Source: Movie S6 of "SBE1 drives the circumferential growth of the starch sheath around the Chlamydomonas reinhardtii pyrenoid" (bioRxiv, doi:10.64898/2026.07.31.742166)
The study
The authors use confocal microscopy of living green algae to follow how starch granules come to form the sheath around the pyrenoid, the CO2-fixing compartment in the chloroplast, and test whether the starch branching enzyme SBE1 plays a part. Earlier work showed that the sheath forms when cells move from high to low CO2.

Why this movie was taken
It shows a field of sbe1 mutant cells given back SBE1 as an SBE1-Venus fusion, for comparison with matching movies of the mutant and wild type. Green is the starch marker STA2-mCherry (SBE1-Venus is not the green signal); magenta is chlorophyll autofluorescence. Cells were grown in 3% CO2, then imaged under an agarose pad in air (0.04% CO2) with constant light. Single panel: first a scroll through the z-stack at 0 min (slices 0.3 µm apart), then maximum projections every 20 min, then a z-scroll at 240 min. Scale bar 10 µm.

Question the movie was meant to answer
In mutant cells carrying SBE1-Venus, do the number, position, size and shape of starch granules change after the shift to low CO2, and if so how?

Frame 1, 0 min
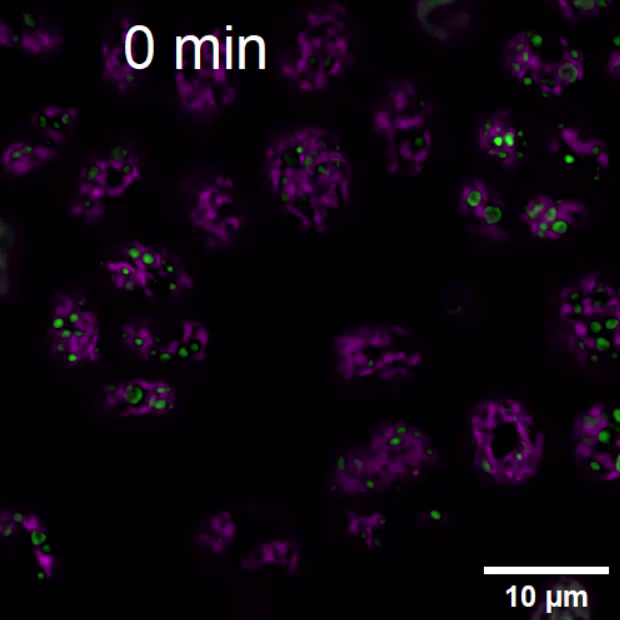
Each Chlamydomonas cell holds one cup-shaped chloroplast, outlined here by chlorophyll in its thylakoids. Near the base of the cup sits the pyrenoid, a Rubisco condensate that the thylakoid tubules supply with CO2. Earlier work showed that when CO2 is scarce, starch plates assemble around this condensate, probably helping to limit CO2 leakage; when CO2 is plentiful, more of the starch lies as granules in the stroma. STA2, a granule-bound starch synthase that makes amylose, labels the starch through mCherry. SBE1 adds branches to the glucan chains, and these mutants carry it again as SBE1-Venus, so the test is whether starch is laid down around the pyrenoid once CO2 falls to air level.

At this point the cells still reflect growth in 3% CO2. Most starch lies as separate, rounded granules scattered among the thylakoids, from small dots to bodies over 1 µm across, and amounts vary between cells. A few larger bodies are brighter at the rim, which could be STA2 at a granule surface or starch around a small pyrenoid. One chloroplast encloses a wide chlorophyll-free space without a continuous starch shell, but that may be the cup's interior rather than the pyrenoid. Because this is a single optical slice, granules above and below are missed and sheaths cannot be excluded.

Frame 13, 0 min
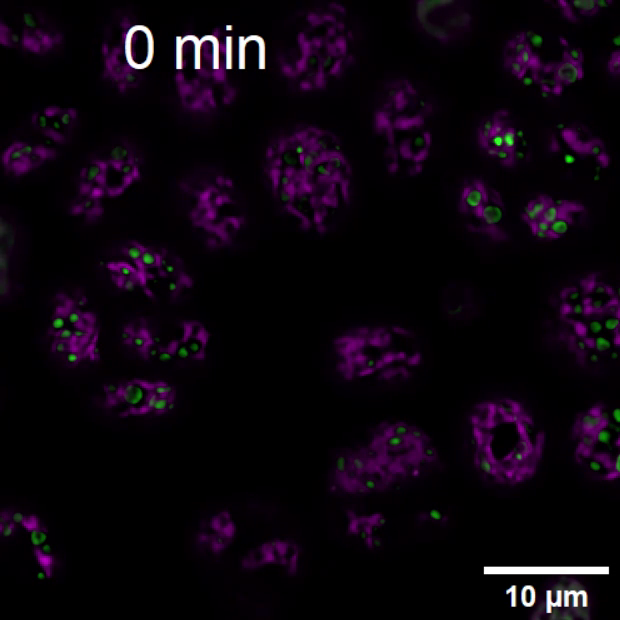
The cells have not visibly changed, and no biological time has passed: the clock still reads 0 min, and the same granules sit in the same gaps between thylakoids, so focus has barely moved, if at all. This is still the high-CO2 starting state, with starch mostly in separate, rounded stromal granules, and it says nothing yet about the response to air-level CO2.

The STA2-mCherry signal differs strongly between neighbouring cells in this plane: some chloroplasts hold several bright granules, while others show almost none. That could reflect real differences in stored starch, for example with cell-cycle stage, or uneven expression of the marker, or granules lying outside this slice. Later changes are therefore best judged by following the same cell rather than by comparing neighbours. Deeper slices are needed to find each pyrenoid and see whether any starch already surrounds it.

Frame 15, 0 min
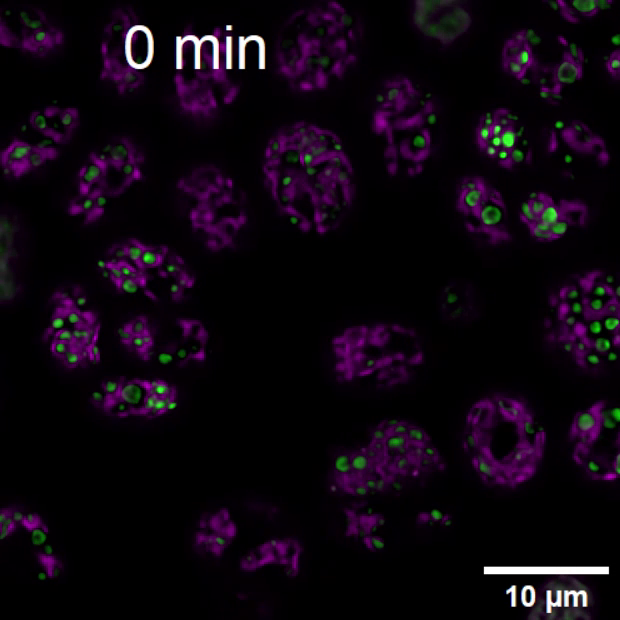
No biological time has passed: the clock is still at 0 min and the focus has moved to another depth, so the granules that appear were already stored under 3% CO2. Their spread through the chloroplast supports a mostly stromal starch pool, with separate STA2-mCherry-marked bodies lodged between thylakoids.

Part of the difference between cells noted earlier was depth: several chloroplasts that looked poor in starch now show granules. Others remain almost empty, so real variation in starch or marker level is still possible.

A few chloroplasts hold one larger body, roughly 1.5 µm across, which stays round in both slices and is dimmer inside or brighter at the rim. It could be a large granule coated with STA2 or a small pyrenoid with STA2 around it; without a Rubisco marker, I cannot say. The wide chlorophyll-free space in the ring-shaped chloroplast persists without a starch shell, which fits the cup's interior better than a pyrenoid.

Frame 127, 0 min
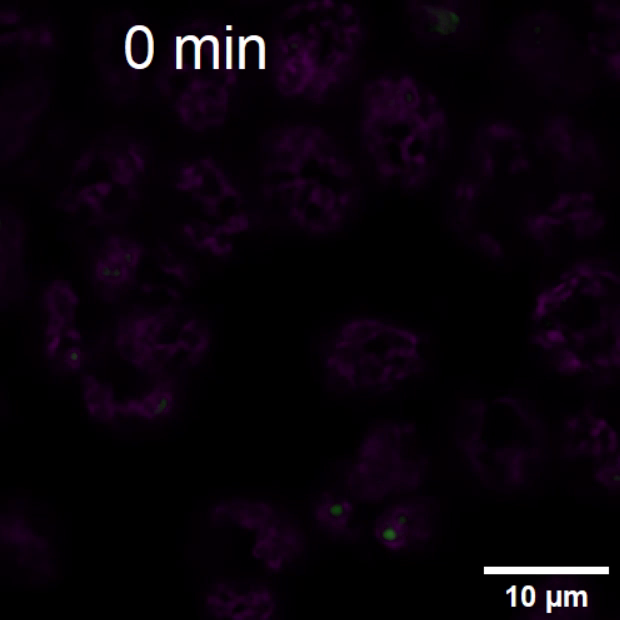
The cells are still in their 0 min, high-CO2 state. The focus has passed through them to the far side of the chloroplasts, so the near-absence of STA2-mCherry here is not starch breakdown: chlorophyll has dimmed too, as expected deep in the sample.

On the way, mid-depth slices cut many cups lengthwise, showing a thin chlorophyll wall around a dark interior and a thick base. The ring-shaped chloroplast opened into such a cup, so its central space is not a pyrenoid. Its thick base lies to one side, in the deeper slices, where short arcs of starch border a small oval space that is a better pyrenoid candidate. Starch in several side-on cells is packed into the base, with only small granules in the walls, so my earlier "scattered" description needs correcting: the granules are separate but often concentrated basally. Some are elongated or curved, and in a few starch-rich bases they partly or almost wholly ring a dark core about 1 µm wide, so some starch may already surround a pyrenoid in high CO2. A few cells stay starch-poor at nearly every depth, so real variation in starch or marker level is likely.

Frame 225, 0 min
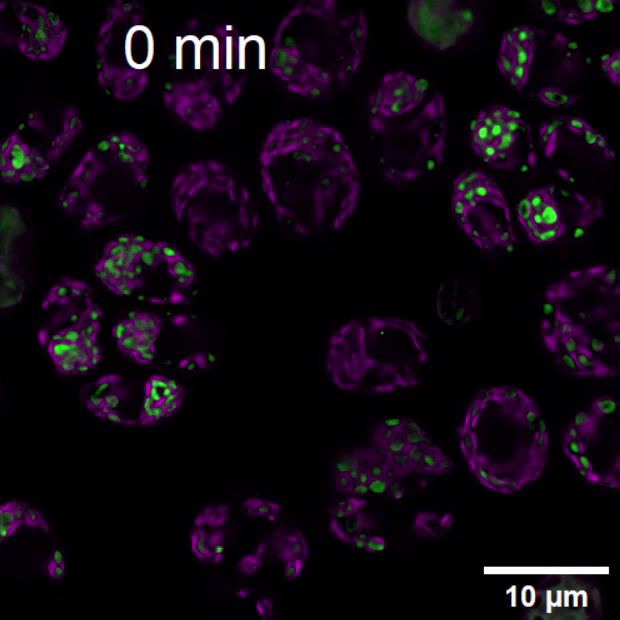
The cells are still in their 0 min, high-CO2 state. The starch that reappears was out of focus at the far side, not newly made, because the focus has come back through mid-depth toward the near side.

In the starch-rich cells, the thick chloroplast base is crammed with bright granules, with small ones strung along the cup walls. Some basal starch is elongated or plate-like, and in one left-hand small cell the granules again ring a dark centre about 1 µm wide. That could be a partial sheath around a small pyrenoid already present in high CO2, or simply granules around a gap; the pieces are thick and mostly distinguishable.

Starch-rich cells include two tight groups of four small cells, probably sisters from recent divisions, while some larger neighbours have almost no STA2-mCherry at any depth. Shared inheritance of starch or marker level might explain this. Thus the baseline to beat is many basal granules, few of them arranged as a sheath.

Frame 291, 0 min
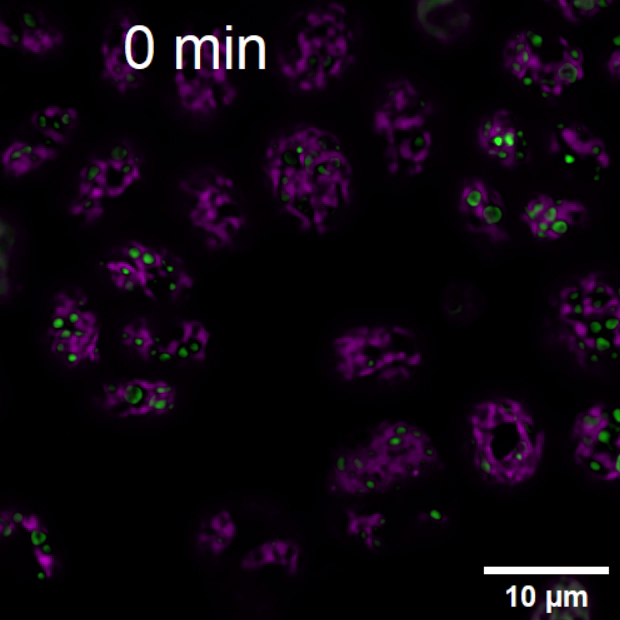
The cells remain in their 0 min, high-CO2 state. The drop in STA2-mCherry is not starch breakdown: the focus has risen from mid-depth to the near side of the chloroplasts, where it then holds still, so the dense basal starch is out of view.

Starch in this outer chloroplast is mostly separate, rounded granules between thylakoids, whereas that packed into the base was often elongated. Crowding by membranes or neighbouring granules, or growth against a small pyrenoid, could explain the difference. In the cell whose granules ringed a dark centre, a shallower slice showed a compact granule cluster there instead. The starch may cap a small pyrenoid, but a gap among packed granules would look the same.

One cell holds two large rounded bodies side by side. Since Chlamydomonas usually has one pyrenoid, at least one is probably a large starch granule, which weakens the small-pyrenoid reading I offered earlier for such bodies.

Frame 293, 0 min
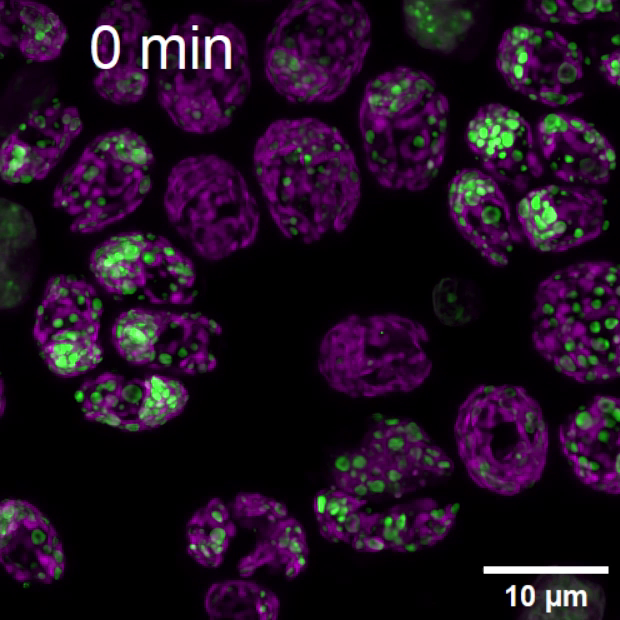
The cells are still in their 0 min, high-CO2 state. The fuller starch load now visible comes from projecting all depths together, not from synthesis, and it sets the baseline for the time course. Total STA2-mCherry is clearly uneven: both groups of four small cells carry a bright mass of granules filling one end of the chloroplast, with separate granules along the walls. Many larger cells have sparser, dimmer granules, and a couple are nearly empty, so this variation is not just a depth effect.

The basal masses probably surround or cap the pyrenoid, but projection stacks granules over one another, so a sheath and a pile would look alike.

Several single large, dim-centred bodies sit well away from the basal mass, some apparently in the cup's chlorophyll-poor interior. This further weakens my small-pyrenoid reading; they could be large granules or even non-starch bodies, such as vacuoles, outside the chloroplast.

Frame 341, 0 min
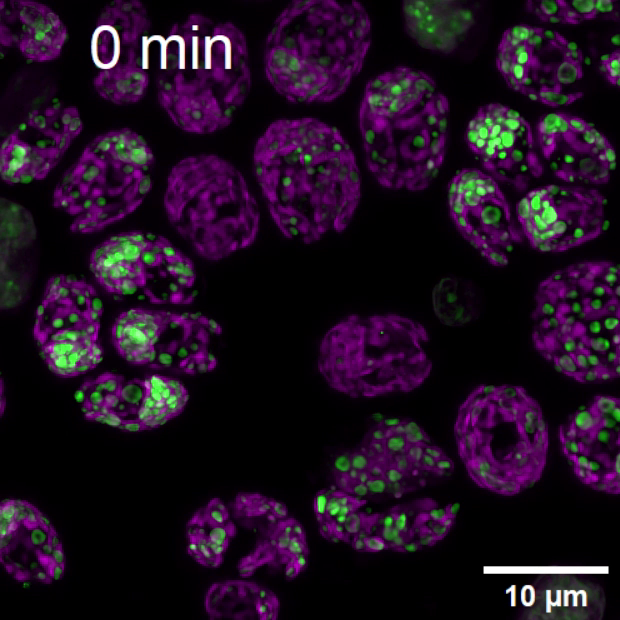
The cells have not visibly changed: the same projection is held at 0 min, with every granule in place, so no response to air-level CO2 can be read yet. The starting state remains mostly separate STA2-mCherry-marked granules, densest at one end of the chloroplast in the two groups of four small cells and sparse in several larger cells.

The ring-shaped chloroplast keeps a dark centre even with all depths combined. That fits a cup lying tilted: its thick base was seen to one side in the deeper slices, so it does not cover the centre, and the hole is the cup's interior seen through gaps in the near and far walls. The hole has no starch shell, and a pyrenoid would normally have chloroplast above and below it. The pyrenoid is more likely to sit in the thick base, where arcs of starch already border a small space.

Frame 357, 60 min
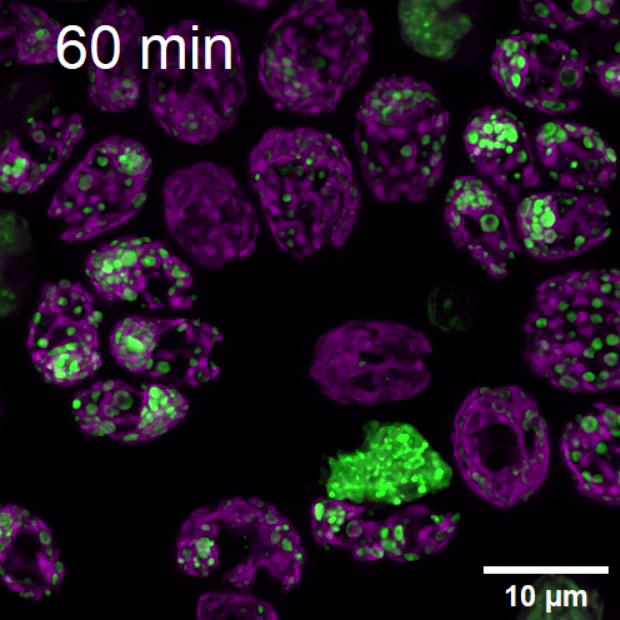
Most cells have not visibly rebuilt their starch during the first hour in air-level CO2. In the groups of four small cells, the basal masses remain clusters of separate STA2-mCherry-marked granules, and starch-poor neighbours stay starch-poor. No clear new sheath appears, though projection could hide thin plates. Starch in the ring-shaped chloroplast looks more like thin, curved outlines by 40 min, perhaps from STA2 or new glucan at granule surfaces. Its central space also widens, however, so a change in cell shape or tilt could contribute.

The dramatic brightening in one angular cell is probably death, not starch synthesis. By 20 min its chlorophyll signal is fading and a diffuse signal fills the body; by 60 min this is intense and largely swamps its granules. Damaged pigments and proteins probably add autofluorescence to any released marker. Its touching neighbour keeps its chlorophyll and discrete granules, arguing against a field-wide CO2 response.

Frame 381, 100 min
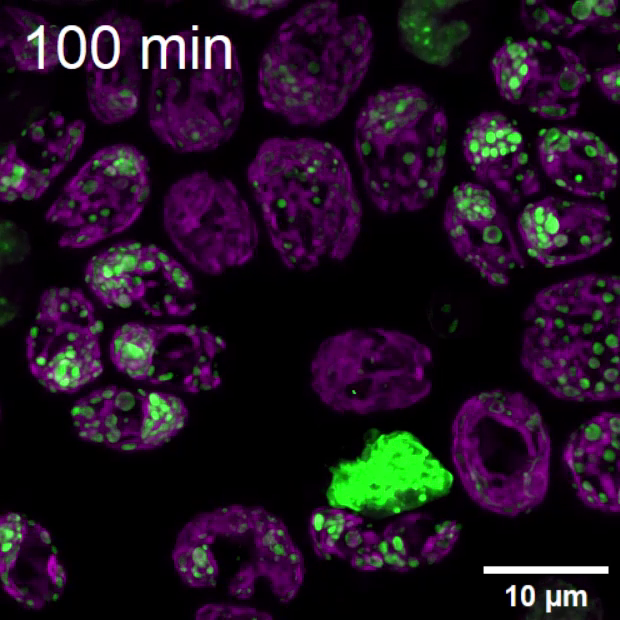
Starch probably begins to gather around pyrenoids by 80-100 min of air-level CO2, in the starch-poor cells. In the ring-shaped chloroplast, curved STA2-mCherry-marked starch in the thick basal wall forms a concave arc by 80 min, and by 100 min a faint rim about 2 µm across continues from it. In the pale cell, the small granules clustered in the base start to link around a dim centre, and a very faint outline appears near one end of the large central chloroplast. Growth of plates along the condensate surface would produce this sequence of granule, arc and rim, but the outlines are faint, and tilt under projection could contribute.

The starch capping one large oval cell looks more streaked, whereas the right-hand group of four keeps distinct rounded basal granules. The C-shaped chloroplast keeps one large body with smaller granules beside it, much as at 0 min. Wall granules largely persist, although they are fading in the large cell next to the pale one.

The dying cell brightens until its granules are lost in diffuse signal, and its neighbour still does not follow.

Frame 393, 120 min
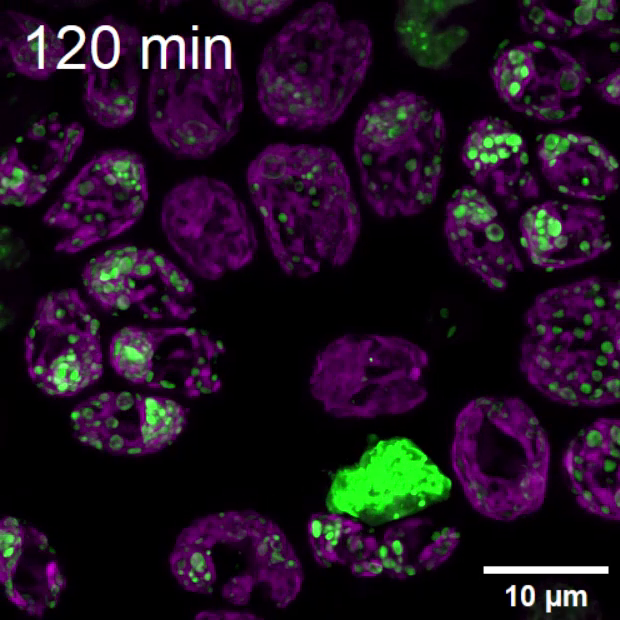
Several starch-poor cells are now building a sheath, two hours into air-level CO2: the outlines that were faint at 100 min are clear. Near one end of the large central chloroplast, a thin STA2-mCherry outline about 2 µm across encloses a dim centre. In the pale cell, the linked basal granules form an oval rim. In the ring-shaped chloroplast, the arc in the thick basal wall has become a nearly closed rim, with brighter beads on one side, while the thin starch elsewhere in its wall breaks into shorter pieces. Size and position fit thin starch growing outward from existing granules around a pyrenoid, although without a Rubisco marker the pyrenoids are inferred.

The bright basal clusters in both groups of four remain granular. Separate wall granules persist in most cells, but in the large cell next to the pale one the total STA2-mCherry signal has fallen by roughly 30% since 0 min. Stromal starch may be broken down there, though bleaching of the marker could contribute.

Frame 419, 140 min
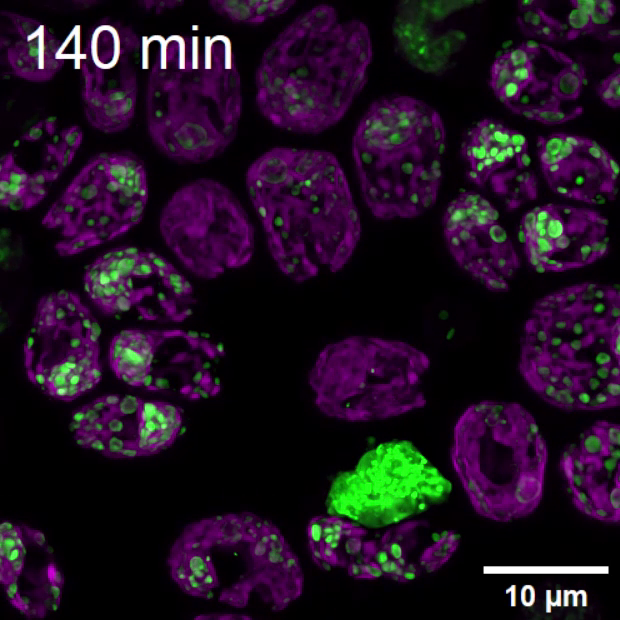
Starch is probably being laid down as thin shells around pyrenoids in several starch-poor cells. The outlines in the large central chloroplast and its pale neighbour persist in the same place. In the thick wall of the ring-shaped chloroplast, the rim has closed into a continuous STA2-mCherry ring about 2 µm across. That cell's central space also narrowed, so some of this could be tilt, but three similar rings in separate cells, each building over successive time points, make tilt alone unlikely. Without a Rubisco marker the rings remain presumptive pyrenoids.

The starch-rich groups of four keep their granular bases and most of their wall granules, so new shells at first add to the old starch there.

In the dying cell, the diffuse signal has started to recede and bright spots show through. Some may be starch granules, but they cannot be matched to those seen at 0 min.

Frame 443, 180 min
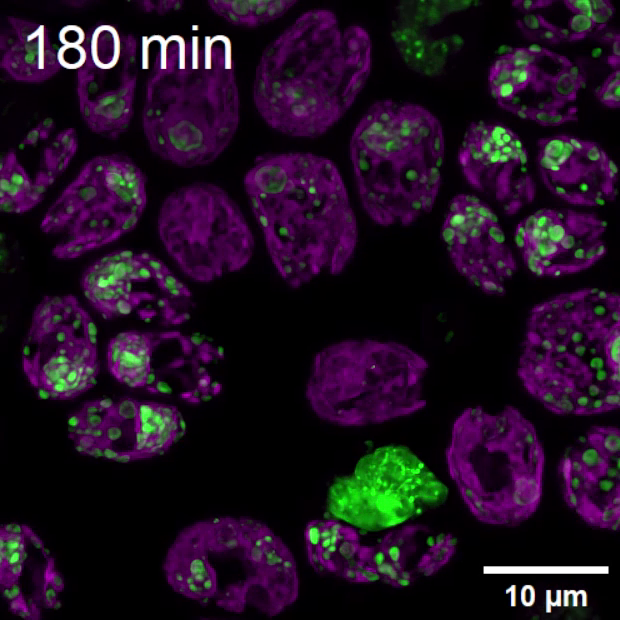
Starch is probably still being added to the presumptive pyrenoid shells in the starch-poor cells. In the pale cell, the thin STA2-mCherry outline has become a brighter, thicker, angular ring about 2.5 µm across. In its large central neighbour and in the ring-shaped chloroplast, the dim centre is filling with signal. In a projection, that fits plates covering the pyrenoid's near and far faces as well as its edge, although more STA2 binding to existing starch could add to it.

The ring-shaped chloroplast has also opened a notch roughly opposite its shell. The central chloroplast's shell likewise lies opposite its opening, where a basal pyrenoid belongs, so a pyrenoid identity is now more convincing.

In the large cell next to the pale one, stromal starch is being lost: its detectable granules have dropped from about 35 to about 19 since 0 min, and its STA2-mCherry signal by about half. Elsewhere many granules persist. In the right-hand group of four, one cell's basal starch has gathered into a compact, rimmed body, while most starch-rich bases remain granular. Two nearly unlabelled chloroplasts show no visible shell, so the response, or the marker, varies between cells. The dying cell's diffuse signal keeps fading.

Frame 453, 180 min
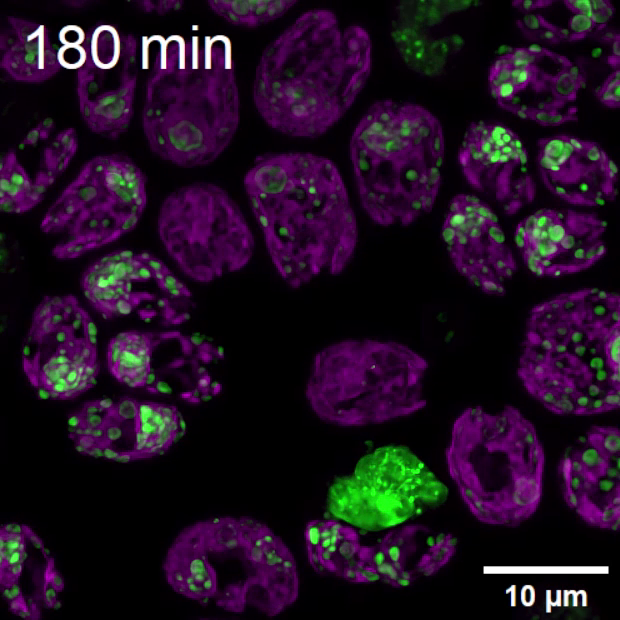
The cells have not visibly changed: the same 180 min projection is held, with every granule and shell in place, so no further starch synthesis or breakdown can be read.

The held view does show that the response differs in form between cells. In the pale, starch-poor cell, the presumptive pyrenoid carries a single thin, angular STA2-mCherry outline, as expected if a few plates meet edge to edge. In the starch-rich groups of four, the base is still mostly packed with separate granules. One of these cells has them gathered into a compact ball about 3 µm across, but the ball looked much the same at 0 min, so it is not a response to low CO2. Existing granules may hide new plates there, or compete with them for glucan. The optical slices at 240 min should help separate these possibilities, because a true shell should appear as a rim around an empty centre at mid-depth.

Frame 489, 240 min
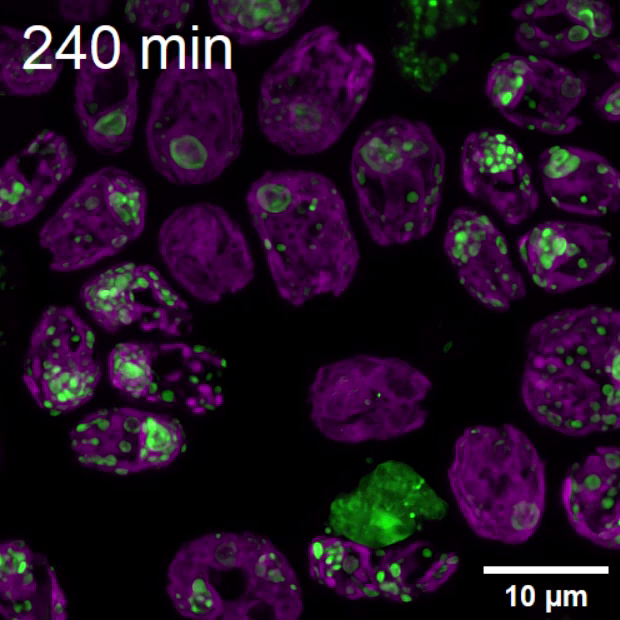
Starch probably continues to build up around presumptive pyrenoids, and the response has spread to more cells. In the pale cell, the angular STA2-mCherry outline has steadily become a brighter, smoother oval shell about 3 µm across. The shell in its large central neighbour has a stronger rim, and the one in the ring-shaped chloroplast is more sharply defined. On one side of the pale cell, loose basal specks have given way to an oval outline around a dim centre; on its other side, a small cell has gained a thick, angular shell. Even some starch-rich bases are changing: one cell of the left-hand group now has a compact, rimmed body in its base, and that in the right-hand group is more distinct.

Several chloroplasts, including the large central one, now show fewer small wall granules. Their glucan might be feeding the shells, but marker bleaching or a shift in depth could also reduce the count. Two nearly unlabelled cells still have no obvious shell. The dying cell is dimming further, probably through leakage or bleaching.

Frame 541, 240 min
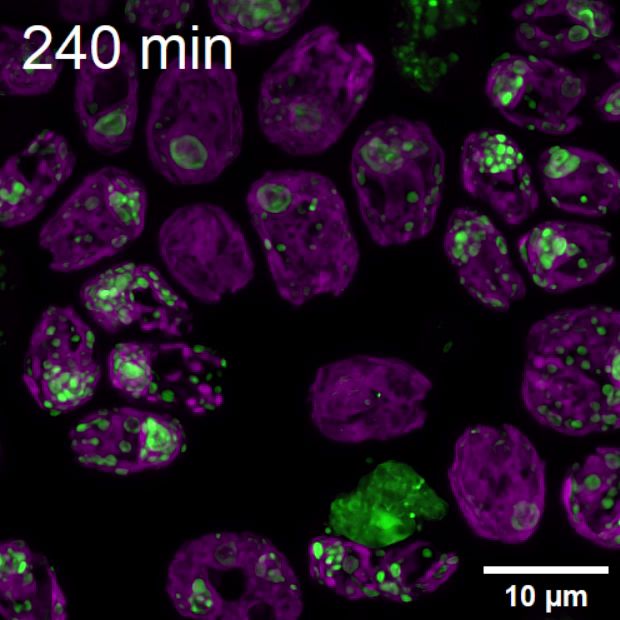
The cells have not visibly changed: the same 240 min projection is held, with every granule and shell in place, so no further starch synthesis or breakdown can be read.

The held view shows that not every STA2-mCherry outline is likely to be a pyrenoid sheath. The most convincing shells, in the pale cell, its large central neighbour and the once ring-shaped, starch-poor chloroplast beside the dying cell, are single, about 2-3 µm across and near one end of the chloroplast, as expected for a pyrenoid. Other cells also carry dim, rimmed bodies of about 1.5 µm away from the basal starch, like those present at 0 min. The C-shaped chloroplast has more than one small outline, so they cannot all be sheaths.

The shell beside the dying cell is crossed by fine lines, perhaps seams between thin plates. In a nearly unlabelled cell close by, very faint branching lines now lie over the base and could be similar seams. The optical slices should test whether these shells enclose an empty core.

